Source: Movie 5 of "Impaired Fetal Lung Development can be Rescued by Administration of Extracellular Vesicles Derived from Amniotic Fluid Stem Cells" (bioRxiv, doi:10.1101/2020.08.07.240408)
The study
The authors collect extracellular vesicles (EVs) from the culture medium of rat amniotic fluid stem cells (AFSCs) and test what they do in models of underdeveloped fetal lung, including rat lung explants and primary lung epithelial cells isolated from fetal rats at embryonic day 14.5. In the rat model, underdevelopment is induced by giving the pregnant dam nitrofen.

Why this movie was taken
It is part of the EV tracking, here with the medium/large AFSC-EV fraction (mean size about 363 nm); other movies use small EVs. Cultured lung epithelial cells are filmed live with EVs whose RNA cargo carries a fluorescent Exo-Glow label (red). Nuclei are blue (DAPI); the grey background is probably transmitted light. Single panel. Whether these cells came from nitrofen-exposed or control fetuses is not stated. No clock or scale bar is visible in the first and last frames, and frame interval, total duration and scale are not given.

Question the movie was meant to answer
Where is the labelled RNA of medium/large EVs found relative to the epithelial cells, and does this change over time?

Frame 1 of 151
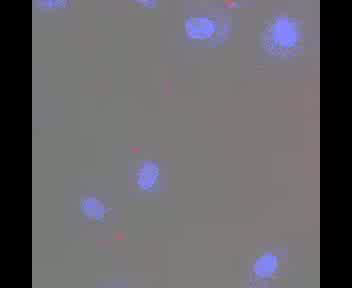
Fetal lung epithelial cells are being offered vesicles shed by amniotic fluid stem cells, and the open question is whether the RNA inside those vesicles reaches them. At embryonic day 14.5 such cells are progenitors of the branching airway, still proliferating and not yet making mature alveolar cells. In other cell types, vesicles of a few hundred nanometres are bound at the surface and taken in by macropinocytosis or other endocytosis. Endocytosed cargo can go on to lysosomes, so RNA must escape into the cytosol to regulate the cell's own transcripts [PMC11648447].

At the start, the cells sit sparsely: five DAPI-stained nuclei lie wholly in view and others are cut by the edge, with no sign of a continuous sheet. Exo-Glow RNA is limited to a few spots, though coarse compression of this frame may hide weaker ones. One lies close to the central nucleus, another near its lower neighbour, a brighter one beside an upper nucleus, and a faint one in the open gap away from any cell; none overlaps a nucleus. These are probably vesicles or clusters that have only begun to settle. Because cell borders are not resolved, each could be in the medium, on the membrane or already in cytoplasm. Dye aggregates could look similar, so repeated association with the same cell will be more informative than proximity now.

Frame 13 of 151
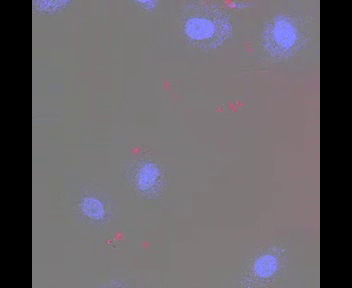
Labelled vesicle RNA is collecting in a few fixed places around the epithelial cells, with no sign of it entering nuclei. The puncta beside the central nucleus and below its lower neighbour hold position. Vesicles this size drifting freely in medium would probably wander, so these are likelier bound to membrane or substrate, or already held in endosomes.

The clearest change is in the gap below the two upper-right nuclei, where a faint Exo-Glow group becomes brighter, rearranges within a small area and gains a separate punctum on one side. Vesicles arriving and clustering there could explain this, as could puncta moving into focus. Other weak spots appear within the first few frames without any approach and never move, so they were probably there already rather than arriving.

Weak DAPI signal around the nuclei, perhaps from cytoplasmic nucleic acid, now hints at the cell bodies. The central punctum lies near the edge of this haze and the new group well outside it, although thin, unseen lamellae could reach that far. Uptake remains unproven.

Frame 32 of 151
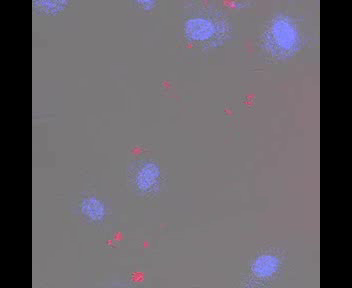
Vesicle RNA is starting to move past the cells, and what moves goes one way. A small Exo-Glow punctum appears in the gap below the upper central cell, then advances stepwise to the lower edge of that cell's DAPI haze, stopping short of the nucleus. Alone, this could be an endosome carried inward by dynein, or a surface-bound vesicle drawn in along a thin protrusion. But the group in the gap near the upper-right cell, until now nearly still, drifts in a similar direction, leaving its side punctum behind, and a new arrival does too. Slow flow of medium is therefore the simpler cause; nuclei and older puncta hold still, which excludes stage drift.

The new arrival is a much brighter cluster beside the cell cut by the lower edge. A faint shadow crosses that cell first, and the RNA signal appears where the shadow has reached, so an aggregate probably sank into focus from the medium above. It does not settle, but keeps drifting away from the cell it passed over. No RNA signal clearly overlaps a nucleus.

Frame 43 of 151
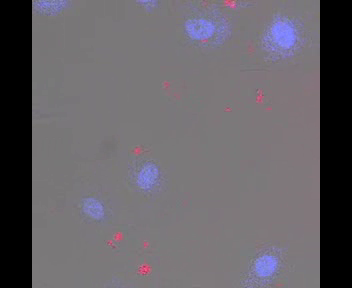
The vesicle RNA near the upper central cell has now come up against its nucleus. The punctum at the edge of the haze fades, then reappears in steps along the underside of the nucleus, ending at its border. If this is one vesicle, a perinuclear endosome is plausible, as endocytosed cargo in many cells is carried there toward lysosomes. It could equally lie above or below the cell, and RNA entry into the nucleus is not shown.

Bulk flow remains the simpler explanation for most of the motion. The group near the upper-right cells, the bright lower cluster and a faint punctum passing the central cell all move in roughly the same direction, at similar slow rates, while the stationary puncta stay anchored. A vague shadow beyond the central cell heads the same way about ten times faster, as expected of something higher in the medium, where flow near a dish surface is quicker. The lower cluster moves on, away from the neighbouring cell. The upper group becomes more compact and gains a small satellite, suggesting a loose aggregate rearranging.

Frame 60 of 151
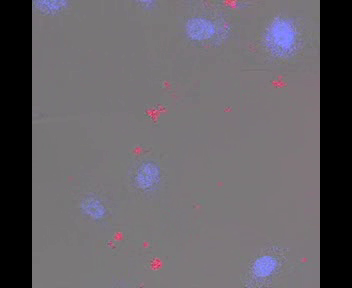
Most of the moving vesicle RNA now looks carried past the epithelial cells rather than taken into them. The punctum at the upper central nucleus keeps going, leaving its border and crossing the cell's DAPI haze on the far side. A second punctum then approaches from below along a similar path. Both share the drift of the other mobile vesicles, which weakens the perinuclear endosome and dynein readings, though active transport is not excluded.

A large Exo-Glow aggregate appears abruptly above the central cell, then drifts on away from the nucleus, changing shape. The fast shadow ran straight to this spot, and its travel drops several-fold as the RNA signal appears, so it was probably this aggregate sinking out of faster flow into the slow layer near the substrate. Size does not set the speed there: the large aggregate keeps pace with the small puncta, while the lower cluster lags, perhaps because it adheres now and then.

The puncta beside the central and neighbouring cells stay fixed, but so do puncta in the open gap, so adhesion to the substrate explains them as well as uptake does. Nuclear entry is still not seen.

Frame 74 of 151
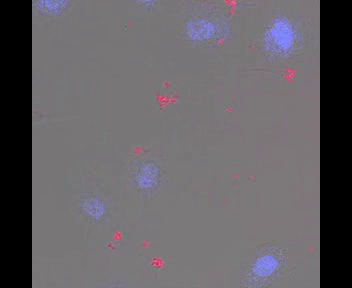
The drifting vesicle RNA is meeting obstacles in its path, though no epithelial cell clearly takes any in. The punctum that crossed the upper central cell's DAPI haze slows, then comes up against the bright Exo-Glow cluster above it, which stays put. The second punctum brightens below the nucleus, stalls briefly, then skirts the haze toward its far side. Such pauses could reflect weak, reversible binding to the membrane, or uneven flow.

The large aggregate keeps moving until one arm reaches the fainter of two stationary puncta in the gap. Contact or overlap in depth is possible; fusion cannot be told. The upper-right aggregate drifts toward the margin of its neighbouring cell, while the lower bright cluster barely advances, probably held more firmly now.

The fixed puncta, beside cells and in the open gap alike, have not moved, as firm adhesion would predict. No labelled RNA clearly overlaps a nucleus.

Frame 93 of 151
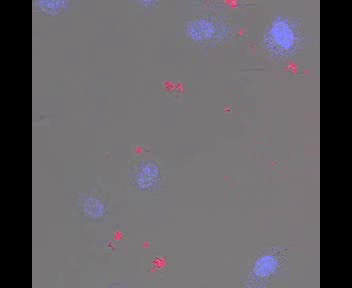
Vesicle RNA is being sorted by adhesion: some is caught and held, while loosely bound particles are carried on past the epithelial cells. The clearest catch is away from any nucleus. The large Exo-Glow aggregate slides clear of the fainter fixed punctum until one end meets the brighter one beside it, then swings about that end from a crescent to a transverse band. It is probably tethered there, to the punctum or the substrate, although overlap in depth is possible.

Holds can also be brief. The first punctum rests against the bright upper cluster for about ten frames, then separates and moves on. The second lingers at the edge of the upper central cell's DAPI haze, then leaves for the gap beside the upper-right cell, which fits reversible contact or uneven flow better than internalization.

Another drifting punctum slides onto the nucleus cut by the upper edge, the first clear overlap of RNA signal with a nucleus, and is gone within a few frames, as passage above or below would explain.

A small punctum joins the trailing side of the lower cluster, so held aggregates may collect passing vesicles. The upper-right aggregate edges up to the outside of its cell's haze, and a satellite appears on its far side.

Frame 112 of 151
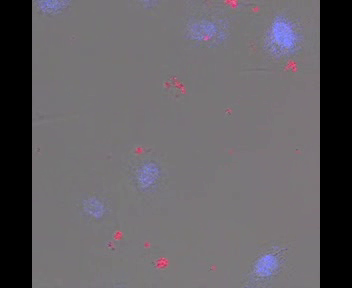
Vesicle RNA now overlaps the nucleus of the upper central cell in projection, more clearly than any earlier punctum on this route. A faint Exo-Glow punctum emerges at the lower margin of its DAPI haze, brightens, then advances stepwise onto the lower part of the nucleus. An endosome being carried inward is possible, but this is the third punctum to come this way and it follows the general drift, so passage over or under the cell is at least as likely. The DAPI signal here has also faded and lost its edge, making position harder to judge.

The second punctum moves on past the stationary bright cluster, then comes to rest in the gap between that cluster and the upper-right cell, outside the cell's haze. It has therefore left one cell only to be stopped in open ground. The upper-right aggregate holds at its cell's margin while its satellite drifts out of view, as expected if the aggregate has adhered. The large aggregate opens into an arc with one end still at the brighter fixed punctum, bowing over the fainter one, so it is probably a loose, flexible chain of vesicles held there. The lower cluster absorbs its trailing punctum and becomes more compact.

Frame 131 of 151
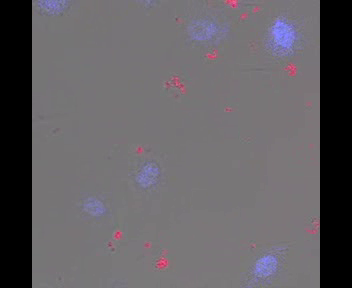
The labelled RNA that overlapped the upper central nucleus does not stay there, so the overlap was most likely passage above or below the cell. The Exo-Glow punctum pauses near the nuclear border, then crosses the DAPI haze and moves into the open gap beyond, following the general drift. Cargo retained by the cell, in endosomes or nucleus, would have been expected to remain. The pause fits brief membrane contact or uneven flow.

Its predecessor has not moved from the gap beside the bright upper cluster, so one of two vesicles arriving by the same route is held there while the other is still drifting; capture seems to depend on local sticky sites rather than on the nearest cell.

Supply continues. A faint spot below this cell brightens into an irregular aggregate, probably by sinking into focus, and moves toward the lower edge of the haze. Another punctum slows beside the lower-right cell, then moves on along its upper margin.

The arc-shaped aggregate, the upper-right aggregate and the older fixed puncta all hold their places, supporting firm adhesion. A small punctum now sits on the downstream side of the lower cluster; it may be newly arrived or shed from it, so capture there need not be permanent. Lasting uptake remains unproven.

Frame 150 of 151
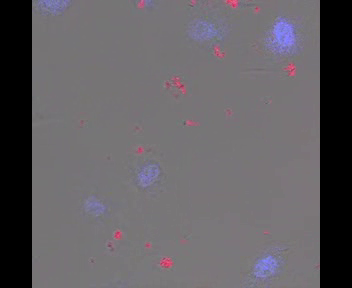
One epithelial cell now appears to hold an aggregate of vesicle RNA at its margin, where three earlier puncta passed by. The irregular Exo-Glow aggregate below the upper central cell advances to the lower edge of its DAPI haze, stops about a third of the way through this interval, and from then on turns in place, shifting only a little sideways. A flexible tether to membrane or adjacent substrate would probably do this. It remains outside the nucleus, and engulfment is not shown.

The third punctum drifts on past the bright cluster and out of view, while the second stays held in the gap nearby. Delivery continues: a drifting shadow in the gap beyond the lower-left cells gains Exo-Glow signal, supporting the idea that such shadows are vesicles above the focal plane. The lower cluster loses its downstream punctum and shifts slightly late on, so its hold is weak. The arc and older puncta stay put.

Over the last three frames, RNA signal builds up at one side of the nucleus cut by the upper edge, where a drifting punctum overlapped briefly some sixty frames ago. A vesicle sinking onto or above the cell would look like this; so short an overlap cannot separate entry from depth.

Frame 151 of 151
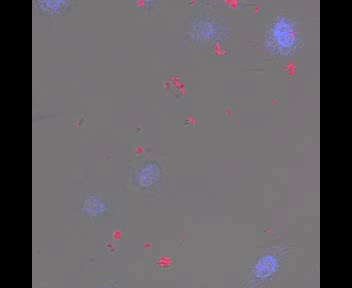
Vesicle RNA keeps drifting past some cells while staying held beside others, and this single step adds no evidence of lasting uptake. The aggregate at the upper central cell's margin keeps its bent shape and shifts only slightly toward the haze, as expected if it is tethered. The arc and the upper-right aggregate hold their places. The elongated aggregate in the open gap becomes more compact, and a small punctum near the lower-right cell advances a little, so loosely held vesicles are probably still moving.

A faint Exo-Glow spot now overlaps one side of the bright upper-right nucleus, with no punctum seen approaching it in the frames before. It could be a vesicle above or below the cell, or simply become visible as compression refreshes the image; one frame cannot show entry. The signal at the nucleus cut by the upper edge persists, still at its side, leaving nuclear entry undemonstrated.

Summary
Amniotic fluid stem cell vesicles reach sparse fetal lung epithelial cells by drifting through the medium, and their RNA accumulates where they stick. No clock is given, so times are frame numbers. At frame 1, Exo-Glow RNA is scarce, partly because compression hides weak spots; labelled area rises about sevenfold by frame 61, then changes little. Some puncta stay almost fixed throughout, both beside cells and in open gaps, so they are probably adherent. The others share a general drift, and shadows that later gain RNA signal cross faster than anything in focus, which argues for slow flow, and sinking out of it, over active transport.

Between frames 21 and 131, three puncta pass the upper central cell, pausing at or crossing its DAPI haze before leaving. The first then rests against a bright cluster (74–84) and moves on, the second comes to rest in the gap by frame 112 and stays to the end, and the third drifts out of view. Larger aggregates are held longer: one is caught by a fixed punctum from about frame 81 and swings into an arc by 112, another stalls at the upper-right cell's margin from about 90, and a third stops at the upper central cell from about 137. The cells barely move, and no engulfment is visible.

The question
The movie answers this partly. The labelled RNA lies mostly in the gaps and beside cells. It does shift toward cells: from frame 61 to 151 the labelled area within about one nuclear width of nuclei roughly doubles, while that farther out falls by about a fifth. Much of this is two aggregates held at cell margins (upper-right cell, from about frame 90; upper central cell, from about 137).

Overlap with a nucleus is rare. It is transient at the upper-edge nucleus (84–90) and the upper central nucleus (around 112), and returns late at the upper-edge nucleus (148–151) and the upper-right nucleus (151). In the small-EV RNA movie (Movie 2), by contrast, signal stays at one nucleus and grows along its margin, so lasting association is visible in this assay when it occurs. Without depth, a membrane marker or later frames, the overlaps here cannot establish nuclear entry. Surface binding and uptake also remain unseparated, so the movie supports association over time but not internalization.

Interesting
1. The RNA cargo often arrives as aggregates. If nuclei are about 10 µm wide, some span several micrometres, far above the 363 nm mean. Clumping could favour macropinocytosis or phagocytosis and make dose uneven between cells. I am fairly sure of aggregation, but not of its cause; dye or preparation could produce it. Compare membrane-labelled EVs, dye-only controls and particle sizing in culture medium.

2. Fixed sites appear to catch passing vesicles, as with the swinging arc, the lower cluster and the punctum stopped in the gap; the bright upper cluster held one and let it go. Matrix, unseen protrusions or sticky vesicles could anchor them. I am moderately sure of tethering, and unsure of the anchor. Test with a membrane dye, matrix staining, cell-free dishes and washing.

3. DAPI signal fades in all five whole nuclei: by more than half in the upper central, central and lower-left, and less in the two brightest, where saturation may hide some loss. Several nuclei also fade in Movie 2, so bleaching or defocus is the likely cause; the upper central nucleus fades most and loses its edge. Chromatin change or cell stress is possible, but my confidence in biology is low. Test with z-stacks, a viability dye and EV-free controls.

